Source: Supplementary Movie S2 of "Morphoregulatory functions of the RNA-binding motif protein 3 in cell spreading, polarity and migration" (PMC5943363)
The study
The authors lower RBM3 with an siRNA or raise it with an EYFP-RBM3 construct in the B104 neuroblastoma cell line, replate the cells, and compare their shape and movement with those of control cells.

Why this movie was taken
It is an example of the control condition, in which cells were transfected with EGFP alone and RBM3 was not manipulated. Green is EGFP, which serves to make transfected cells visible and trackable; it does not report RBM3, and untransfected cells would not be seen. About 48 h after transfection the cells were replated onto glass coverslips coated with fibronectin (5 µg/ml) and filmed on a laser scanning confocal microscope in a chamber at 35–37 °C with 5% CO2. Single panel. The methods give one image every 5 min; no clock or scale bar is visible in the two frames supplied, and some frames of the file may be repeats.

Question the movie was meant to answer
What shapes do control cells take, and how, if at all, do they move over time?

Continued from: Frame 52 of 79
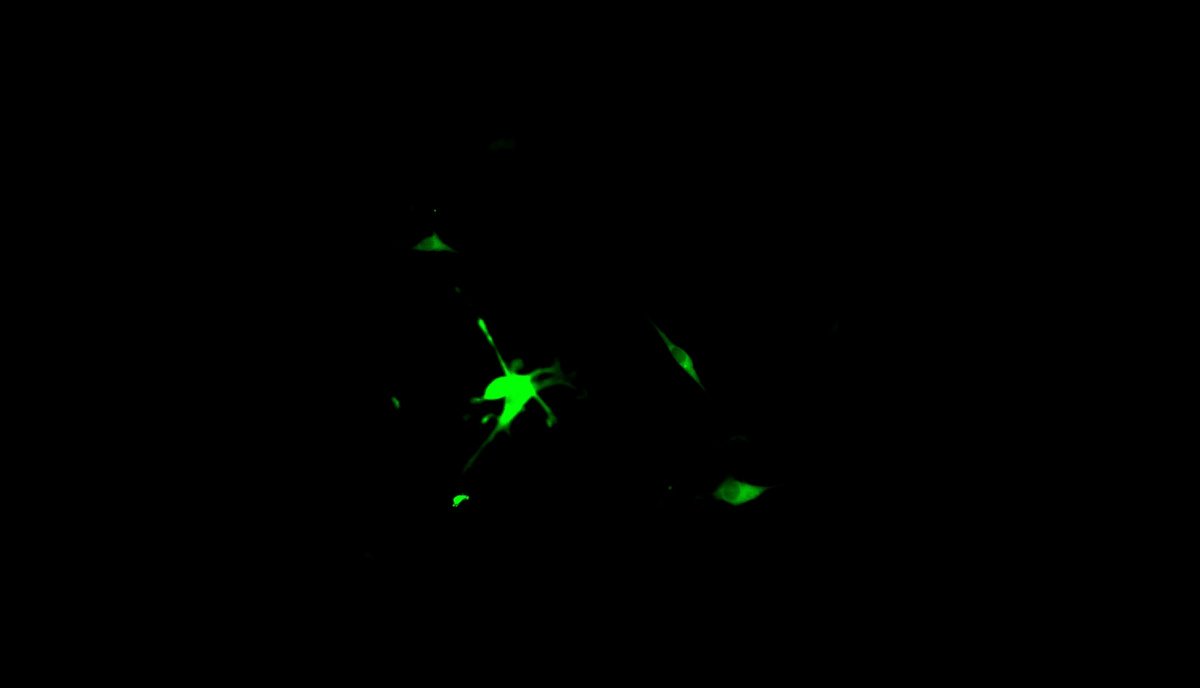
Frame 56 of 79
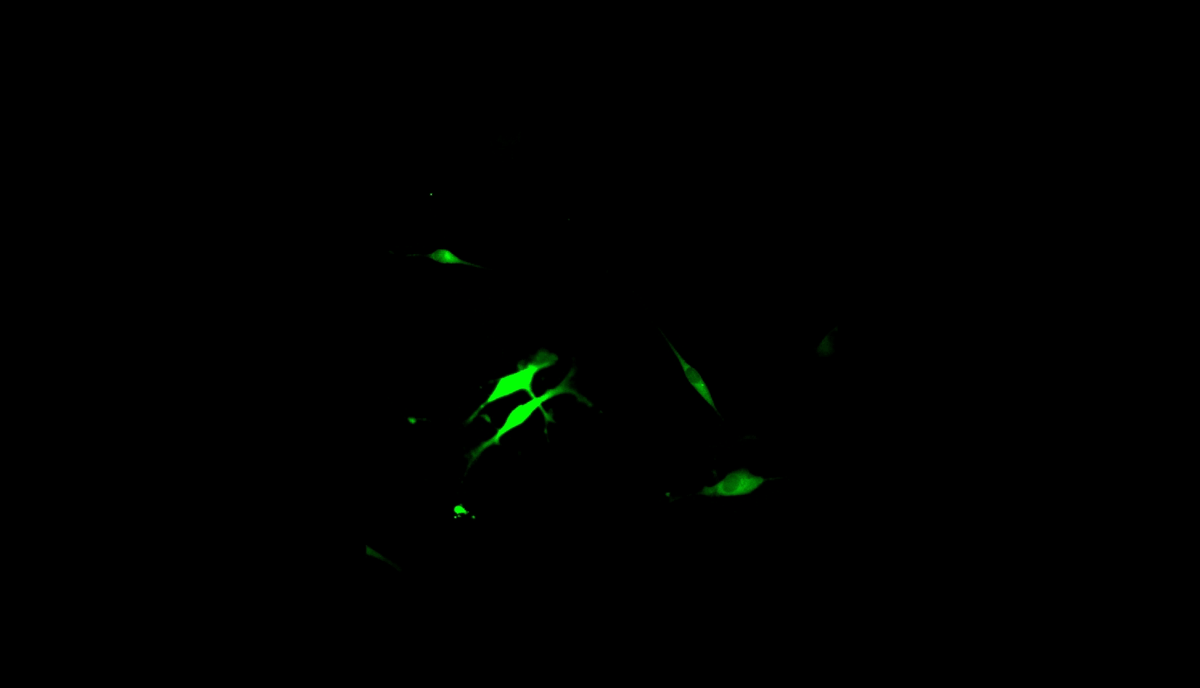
The two bright control cells separate, showing that they had been pressed together or overlapping rather than fused. The upper body's stalk with the swollen tip shortens over two nominal 5 min intervals and is gone by the next, leaving a speck behind for a time, so that anchor probably failed as actomyosin contracted. A gap opens meanwhile, and within one interval the contact reduces to a thin strand, as expected if cell–cell adhesion yields to opposing traction. Each body keeps its own rear process through the separation, which suggests that the upper is the formerly brightest cell and the lower the central cell; the stalk's withdrawal into the upper body argues the other way, and saturated EGFP hides the boundary. The strand seems to continue beyond the lower cell, so it may be the upper cell's process crossing its neighbour. The upper cell then spreads a broad lamella away from the contact, while the lower stretches between a forked end and a long tail.

The former club-shaped cell, now a slender spindle, glides along its axis, both ends following. The larger cell, once broadly spread, lengthens its blunt end with little nuclear travel. The small compact cell, once tapered, loses its side corner and becomes a spindle.

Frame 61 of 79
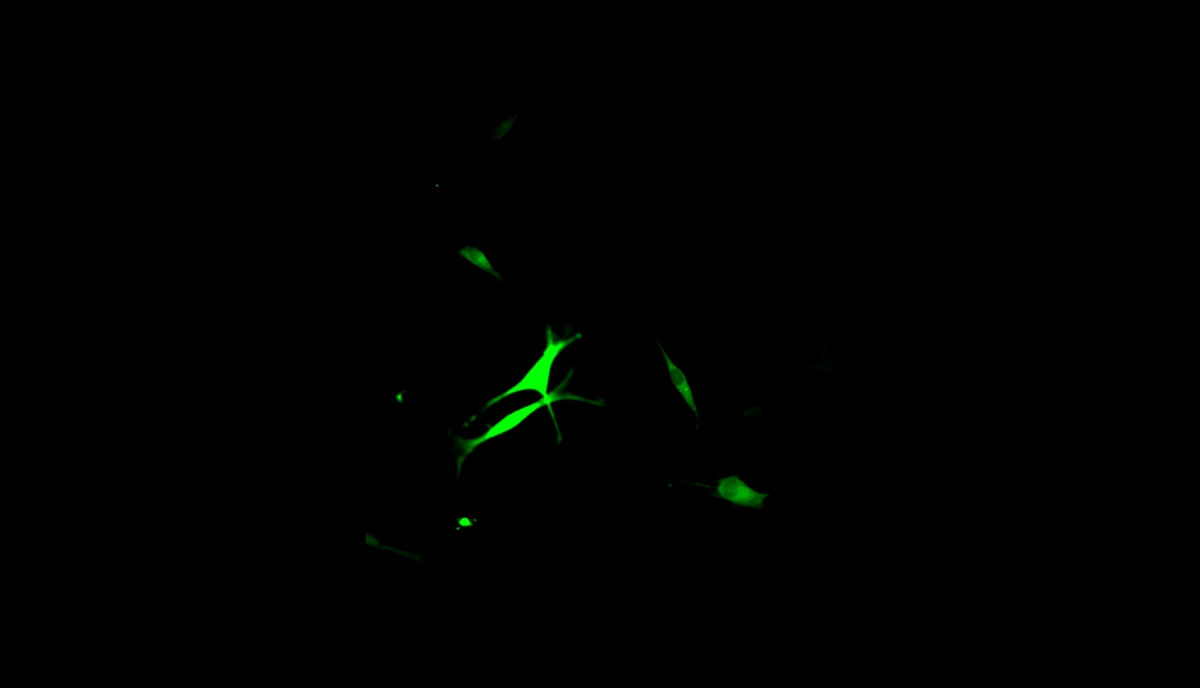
The upper bright control cell is moving off while still tethered to its neighbour. Its broad lamella splits into narrow branches within about three nominal 5 min intervals, and the body follows toward them as its rear stretches into a tail that ends in beads, so rear anchors probably still hold as cytoplasm drains forward. The link to the lower cell thickens, and the process beyond it straightens and lengthens in line. This supports a process crossing the neighbour, though saturated EGFP still hides the boundary. The lower cell narrows and shifts its body toward its fanned end.

The larger cell reverses polarity early: its blunt end collapses into a thin tail and its opposite tail withdraws as that side broadens. Its nucleus barely moves, so cytoplasm is redistributed ahead of any travel.

The small spindle cell travels furthest, its trailing process holding before it disappears late, consistent with adhesion release. The slender spindle drifts sideways, one end swinging more than the other, so travel need not follow the long axis.

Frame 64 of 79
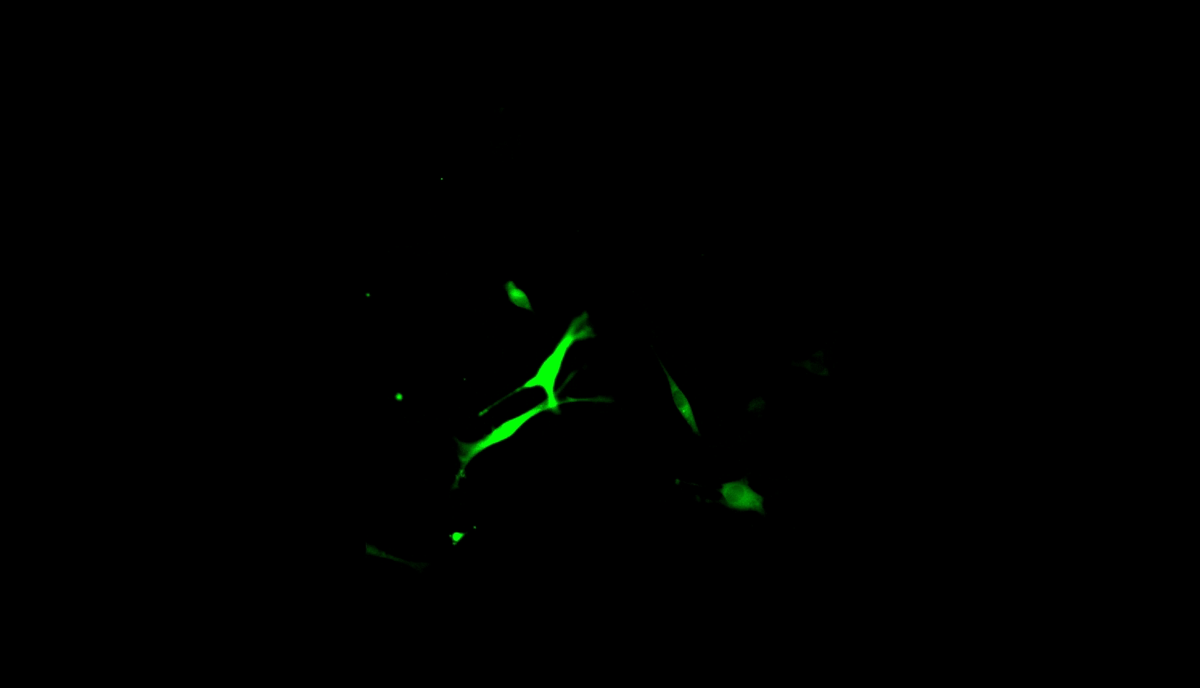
The upper bright control cell withdraws the process that crossed its neighbour. Over about three nominal 5 min intervals the process first thins to a beaded tip, then shortens by more than half and ends as a stub, while the link to the upper body thickens. This supports the upper cell as its owner, though the boundary stays hidden; the distal anchor probably failed and contraction drew cytoplasm back. Its front branches consolidate into a flattened fan and the body advances as the rear tail thins to a thread, so one front is beginning to dominate.

The small spindle cell shifts abruptly, by nearly one body length within one interval, both ends moving. Its rear briefly rounds and brightens, then it flattens, consistent with sudden release and respreading.

The slender spindle now glides along its axis, nucleus included. The larger cell's old blunt side reduces to a thread and specks, while its nucleus shifts only slightly toward the new front. A faint cell glides to the edge of the field until only a sliver remains.

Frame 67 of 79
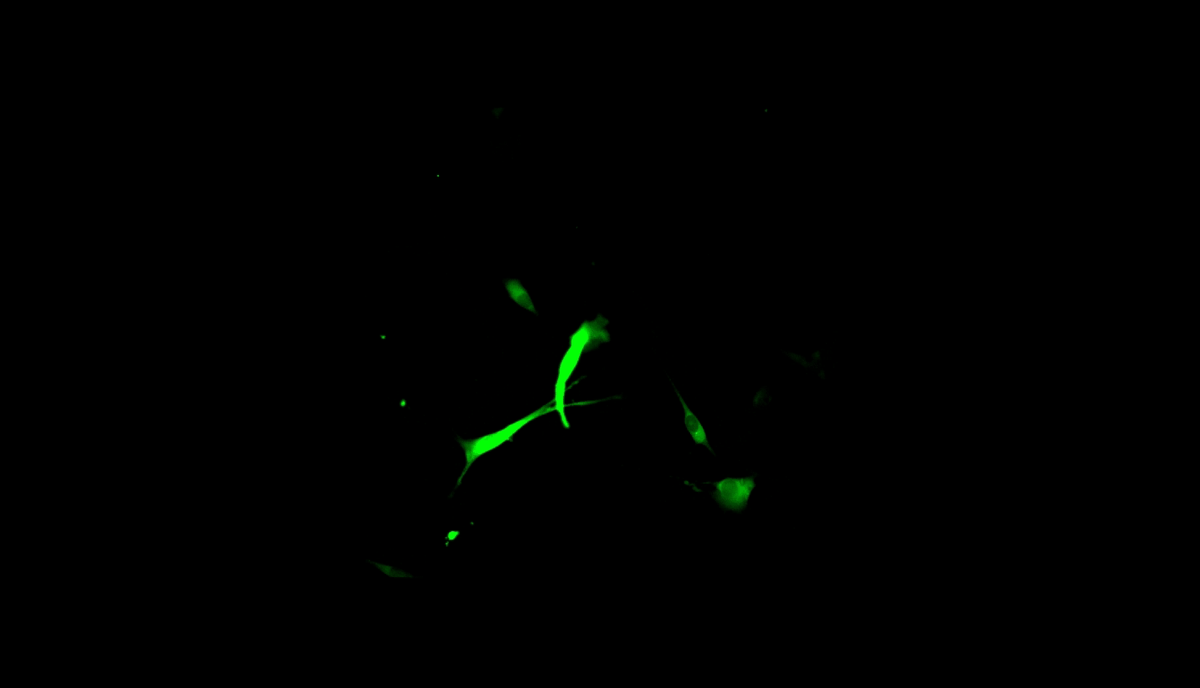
The upper bright control cell has exchanged one rear for another. Its beaded tail breaks into separate swellings in the first nominal 5 min interval and is gone within about 15 min, so the rear anchors probably failed and contraction drew much of the cytoplasm in. Meanwhile the stub beyond the crossing regrows into a stout process in line with the body, so its earlier withdrawal was temporary. At the other end, one fork branch shortens while a flattened lamella spreads sideways, turning the front.

The lower cell's neck thins into strands that continue past the crossing as fine processes. This favours overlap, though saturated EGFP still hides the boundary.

The slender spindle's nucleus advances mainly in one interval; its leading tip then lengthens as its rear process thins, so nuclear movement and protrusion proceed in steps. The larger cell's pointed new front collapses and the cell broadens, its nucleus shifting slightly backward, so its polarity reversal has not yielded travel. The small spindle cell flattens further with little displacement.

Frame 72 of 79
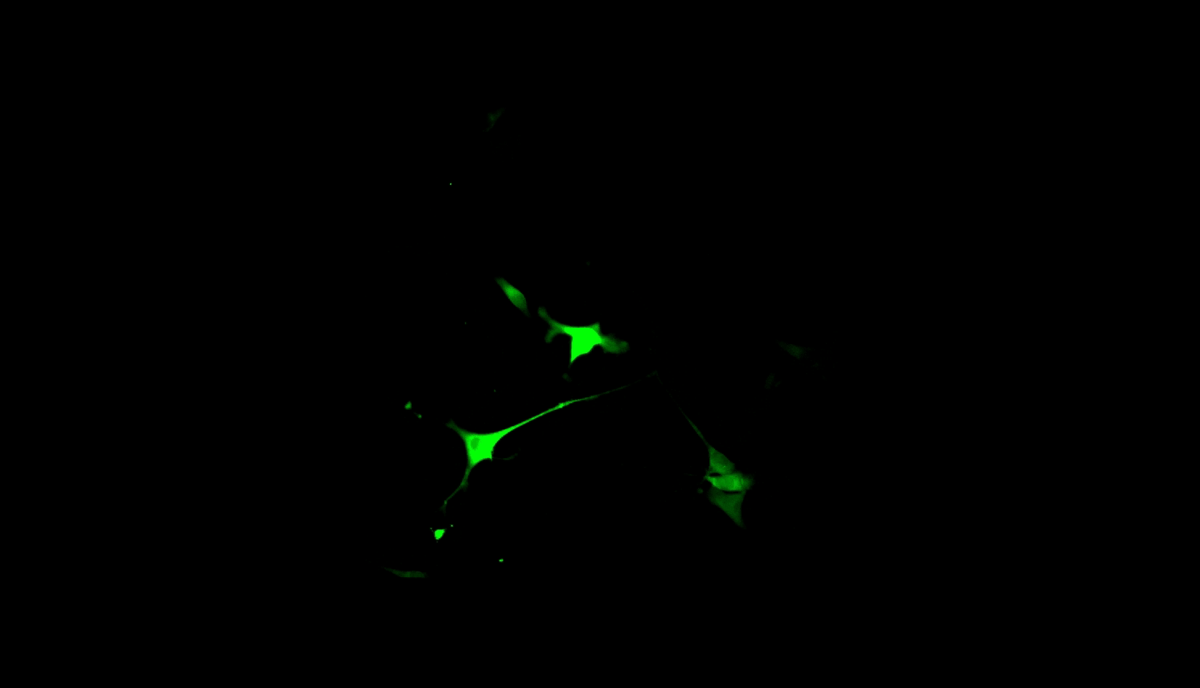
The upper bright control cell releases its rear, settling that the two bright cells overlapped without fusing. Its stout process pinches to a neck, then is drawn into the body within one nominal 5 min interval, probably after its anchor failed under contraction. The lower cell's process remains continuous across the old crossing. With its tail gone, the upper cell bunches up and spreads opposed lamellae, so it loses its single front.

The lower cell's body draws back from the crossing and its neck thins into a long process as the distal tip holds or extends. Its nucleus becomes visible, as the central cell's was early on, while the upper cell stays as saturated as the brightest cell always was; this favours the lower being the central cell. A fine side process sprouts.

The slender spindle advances until it abuts the larger cell, paying out a thread-like tail whose tip ends near the lower cell's process; true contact is uncertain. The larger cell resolves into a brighter body and a dim sheet separated by a dark gap. Their combined EGFP stays nearly level as the sheet emerges, no other labelled cell arrives, and the sheet shows no clear nucleus. It may be a lamella of the same cell or a neighbour already underneath; without visible rounding, division is unlikely.

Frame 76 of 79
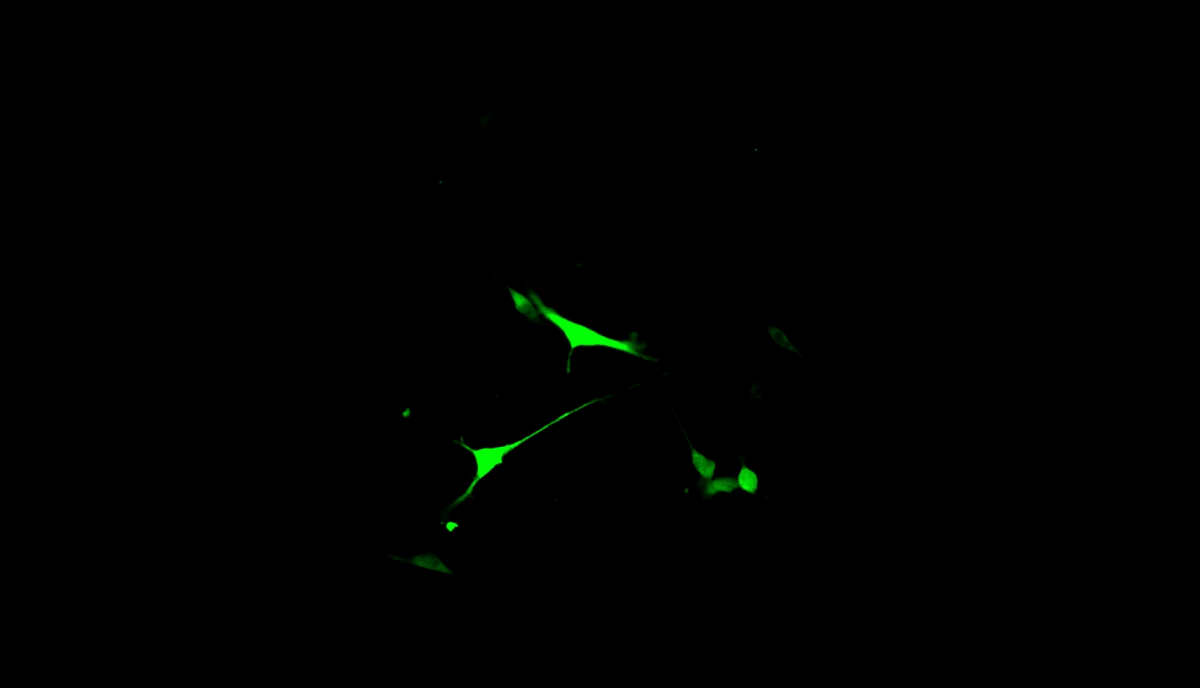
The upper bright control cell turns its opposed lamellae into a balanced stretch. Over about 20 min at the nominal interval, both ends lengthen while the body narrows into a long spindle and hardly travels. Two adhesive fronts probably pull against each other, as at earlier stalls. A lower side process joins up with a separate swelling, then thins, and in the last interval one fan resolves into a fine process and small lobes.

The lower cell loses its fine side process: it breaks into pieces, leaving a brief lobe. Its long process holds, and late on its body shifts and narrows as the opposite corner thins.

The brighter body beside the slender spindle rounds within one interval and shifts by about half its diameter, while the dim sheet first holds its outline and then contracts and brightens, still joined to or touching the rounded body. A lamella losing its grip and overlapping cells pulling apart both fit. Rounding could reflect weakened adhesion or approaching mitosis, but no division is seen. The slender spindle stays tethered by its thread, and the small spindle cell glides alongside the upper cell's end; contact there is uncertain.

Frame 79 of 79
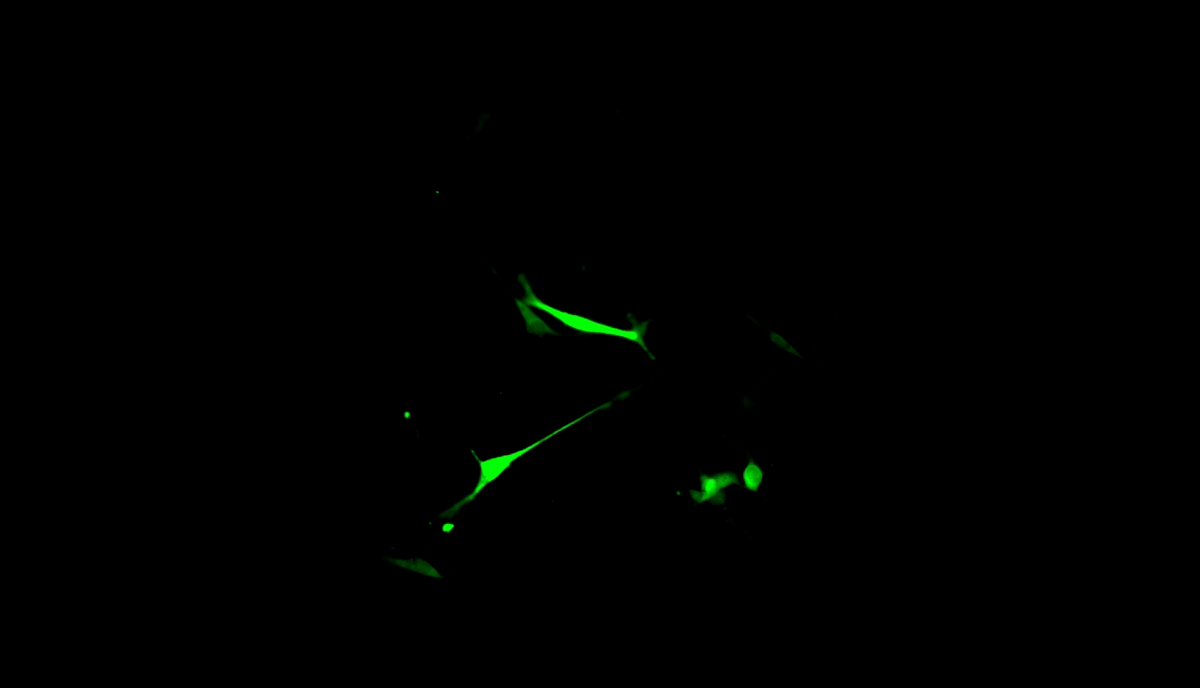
The slender spindle's tether has failed. Its long thread disappears within one nominal 5 min interval, leaving a short process that then draws in as the body bunches over the contracted dim sheet. Anchor loss and contraction probably pulled it forward; the bright patch may be overlapping or thickened cytoplasm. The adjacent rounded cell stays compact without dividing, and its bridge to the sheet thins to a faint link.

The upper bright control cell likewise loses its side process in one interval, but its forked ends still oppose each other, so it becomes a slimmer spindle with little net travel. Alongside it, the small spindle cell's nucleus advances, its front broadens, and a bright swelling in its tail disappears last, probably as cytoplasm moves forward.

The lower cell stops retreating: its body slides mainly sideways to the long process, whose distal end swells while the opposite corner process shortens.

To the end, control cells range from spindle to multipolar and move intermittently: protrusion, stall, abrupt release and reorientation.

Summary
B104 cells move when one adhesive end outcompetes the others. Integrin grip, actin-driven protrusion and myosin contraction are the likely machinery, known from other cells; EGFP shows only cell shape.

Times are nominal, from frame 15, at 5 min per frame; no frame repeats the one before it. In the 70 min before that (frames 1–14), rounded cells attached and spread, except for one small oval that never did. By frame 15 the cells were elongated or multipolar. By 15–45 min (frames 18–24), bodies advanced while tails stretched, and the central cell's tail then recoiled within about two intervals. At 60–75 min (frames 27–30), the brightest cell polarized, released its tail and turned as a losing front branch became the new rear. A faint cell rounded up and probably divided at 75–80 min (frames 30–31). The two bright cells met at about 135 min (frame 42), began separating at 195–205 min (frames 54–56) and were fully apart by 275 min (frame 70). By 320 min (frame 79), one was a stretched spindle with opposed ends and the other had a long process.

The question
The movie answers this partly. Control cells start round (frame 1) and take club, tapered, spindle, broadly spread and multipolar shapes (frames 15, 27, 46, 64), and single cells switch between them. They move intermittently: they protrude, thin a tail, release it and often reorient, reverse or stall (frames 18–30, 61–72). Some travel clearly, such as the slender spindle (frames 62–72) and the small spindle cell (frames 55–62, including nearly one body length in a single interval), while balanced cells mostly change shape in place (frames 76–79).

There is no scale bar, so absolute speed is unknown, and few cells were followed. Saturation and contact obscure some identities: the upper bright cell after separation is probably the original brightest one, and whether the dim sheet beside the rounded cell late on (frames 68–79) is a second cell is unresolved. RBM3's effect cannot be judged without the other conditions.

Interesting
First, the bright cells stayed broadly joined for roughly an hour (frames 42–54) and crossed by one process for over an hour more (to frame 69), with lamellae spreading away from the contact before they parted. This could be delayed contact inhibition of locomotion; in neural crest, protrusions repolarize away from the contact before the junction breaks (PMC4552721). I am confident of the contact and separation, less so of the cause. Two differently labelled populations, an adhesion marker and protrusion measurements at contact-facing and free edges would test it.

Second, a thinning process beaded and broke, leaving its swollen tip behind (frames 46–52). Its adhesion may have outlasted the connecting cytoplasm. Other migrating cells leave vesicles at the tips and junctions of retraction fibres (PMC11473597), but nothing here identifies the fragment as one. The fragment is clear; the mechanism is a guess. Membrane and paxillin reporters, with myosin inhibition or different fibronectin densities, could show whether tension and adhesion strength set breakage versus recoil.

Third, a front branch became a tail as the brightest cell turned (frames 27–30), so branching may be a way to steer. This was clearest in one cell, so confidence is moderate. Faster imaging of actin and myosin, with local Rac activation in one branch, would test whether the winner can be chosen.

